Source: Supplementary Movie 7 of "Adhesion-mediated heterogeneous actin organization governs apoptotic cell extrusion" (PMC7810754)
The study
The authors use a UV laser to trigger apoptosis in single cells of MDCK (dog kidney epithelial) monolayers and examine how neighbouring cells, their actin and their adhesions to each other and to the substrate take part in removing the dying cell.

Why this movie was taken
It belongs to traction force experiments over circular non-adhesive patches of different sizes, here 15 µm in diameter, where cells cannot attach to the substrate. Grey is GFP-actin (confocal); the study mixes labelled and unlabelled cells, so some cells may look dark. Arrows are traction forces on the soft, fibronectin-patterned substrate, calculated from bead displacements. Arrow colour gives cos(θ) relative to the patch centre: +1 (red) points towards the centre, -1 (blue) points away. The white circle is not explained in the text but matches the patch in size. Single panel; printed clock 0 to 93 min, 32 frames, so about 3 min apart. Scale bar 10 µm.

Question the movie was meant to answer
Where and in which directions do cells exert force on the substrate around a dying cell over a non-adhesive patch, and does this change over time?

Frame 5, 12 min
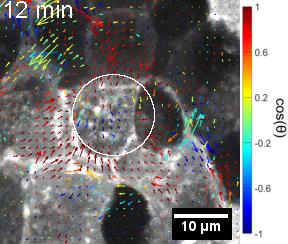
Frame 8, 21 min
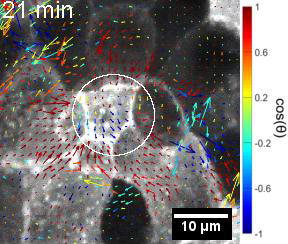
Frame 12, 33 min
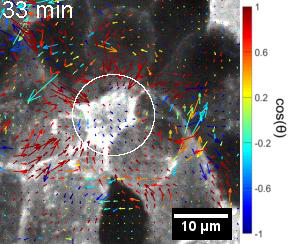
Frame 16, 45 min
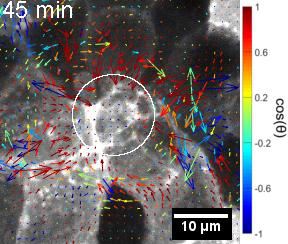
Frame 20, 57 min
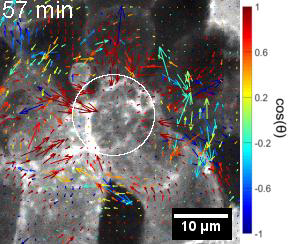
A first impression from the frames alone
Actin accumulates in two separate rounds, first in the dying cell and later around it, with inward traction lagging the first round. Frames: GFP-actin peaks in the dying cell and its rim at about 21-36 min, fades, then rebuilds as crescents and a near-continuous ring at about 60-78 min. Inward arrows are smallest during early contraction (9-12 min) and grow mainly from about 33 min, after most shrinkage. Established: ROCK-driven apoptotic contraction and neighbour purse-strings are known separately. Inference: over ground that gives no foothold, the two may be sequential, with the neighbours rather than the shrinking cell supplying most of the substrate pull.

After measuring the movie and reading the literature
Dying cell brightens first, surrounding actin ring later
In one film, a dying kidney cell fills with actin and shrinks by half within about 27 minutes, and afterwards its rim stands out more and inward pulling on the substrate recovers; which cells own the late rim is untested, and this two-step order is already known.

The tests that would decide this claim, two-colour labelling, focal stacks and original traction values over several labelled cells, cannot be run on these files. The one partial test of ownership, Movie 6, came out against a strict order. There the dying cell is dark, yet border actin, mostly of neighbours, is strong by 15 min, dips at 36 min and returns, and traction fades while the inner rim brightens. The full pattern repeats in 0 of 3 other movies opened, none of which has a brightly labelled dying cell on a 15 um patch with traction.

In Movie 7 the first round is solid, in 1 of 1 event. Central actin grey level rises from 99 to 215 by 33 min and falls to 122-130 by 66-78 min, while a reference area stays steady. The cell shrinks from 181 to 88 um2 by 27 min. Part of the brightening is concentration, and up to a quarter of central pixels clip.

The second round is weaker than stated. Along the moving outline the rim dips at 51-63 min and recovers, and rim/core contrast reaches 1.65-1.88. But contrast was already 1.44 at 9 min, the late rim is no brighter than the early one and falls to 184 at 78 min, it is not more continuous in absolute brightness, and a fixed band has no second peak. The left border is bright throughout. The dim region also re-expands from 39 to 82 um2, so focal change, swelling or reopening remains possible.

Inward arrows outside the patch are least at 9-12 min and recover with a half-time of 30-33 min, against 15 min for central actin. The lag is graded: the climb begins during shrinkage. The starting value equals the late plateau near the edge, the signal sags again at 75-81 min, and at a lower arrow threshold it returns to the minimum. The early frames carry large arrows over ground that should bear no force.

So the sequence of brightening, shrinkage, late contrast and recovering pull is seen; which cells own the late rim, and which supply the pull, is untested.

The paper states that inward force in this movie grows with extrusion and plots a late traction rise on 15 um patches, N = 3. The authors say dying-cell rings were outside their scope. The biphasic order is in an opened review, and in the title of Kuipers 2014, not opened. Late inward force over non-adherent gaps is known. What is left as new is a roughly 15 min lag in one film.

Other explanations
1. One continuing border cable, the second round being mainly the centre dimming (about 30%). For: no second peak in a fixed band; rim no brighter late than early; left border persists; rim/core already 1.44 at 9 min. Against: rim dips at 51-63 min and recovers; top and lower-right segments sharpen at 69-84 min.
2. Change of focal level, swelling or gap reopening (about 20%). For: dim region doubles, 39 to 82 um2; the paper describes reopening on 30 um patches. Against: reference neighbour intensity steady. Single plane, unresolved.
3. Two rounds both made by neighbours. For: Movie 6 edge actin rises, dips and rises with a dark dying cell. Against: in Movie 7 the first brightening fills the cell interior. It could apply to the rim only, so no separate probability.
4. Traction lag as display or baseline artefact (about 10%, can coexist with 1-3). For: coloured area also nearly doubles at 2.3-3.2 R (0.035 to 0.065); first frames high, even over non-adhesive ground; late values depend on threshold. Against: net radial signal stays near zero far out; the paper's N = 3 mean also rises late.
5. Traction tracks the first contraction, only slowly: the climb runs with shrinkage from 9 to 33 min (rho 0.93). Not excluded.

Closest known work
Nearest opened: PMC8489921 (review, passages): extrusion is biphasic, a dense apical actin structure generally preceding basal ring constriction; MRCK-alpha builds an early, cell-autonomous actin ring in the dying cell. Same order; no traction measurement in the passages read. Left as new: only the roughly 15 min graded lag of substrate pull behind dying-cell actin, in one film.
PMC7810754 (source, opened): inward traction growing with extrusion; dying-cell actin not analysed.
PMC4309897 (opened, passages): non-adherent gaps in keratinocytes; edge force first outward, then grows inward as closure proceeds. Same late inward rise; the gap has no dying cell.
PMC8860846 (opened, passages): contractility in the apoptotic cell promotes RhoA activation at its border with neighbours. No traction in the passages read.
Not opened: Kuipers et al. 2014 J Cell Sci, 'Epithelial repair is a two-stage process driven first by dying cells and then by their neighbours' (title seen; the same order; whether it measured traction was not checked); PMC5748977 Gagliardi 2018 and PMC7987746 Atieh 2021 (both tried, not in the open collection).

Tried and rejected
Second actin peak in fixed rings: not found, so a hand-drawn moving outline was used. Bleaching or gain change: rejected, reference area steady. Drift: regions shift differently (lower-left up to about 9.7 px horizontally, top-right up to 2.4 px), so cell movement or unreliable registration; not corrected. Arrow threshold: the 9-12 min minimum survives three thresholds, the late plateau does not at 40. Proxy check on Movie 6: coloured area rises and falls as seen by eye, net radial near zero, in line with the paper's anisotropic description. Exact-title search for Kuipers 2014 did not return it.

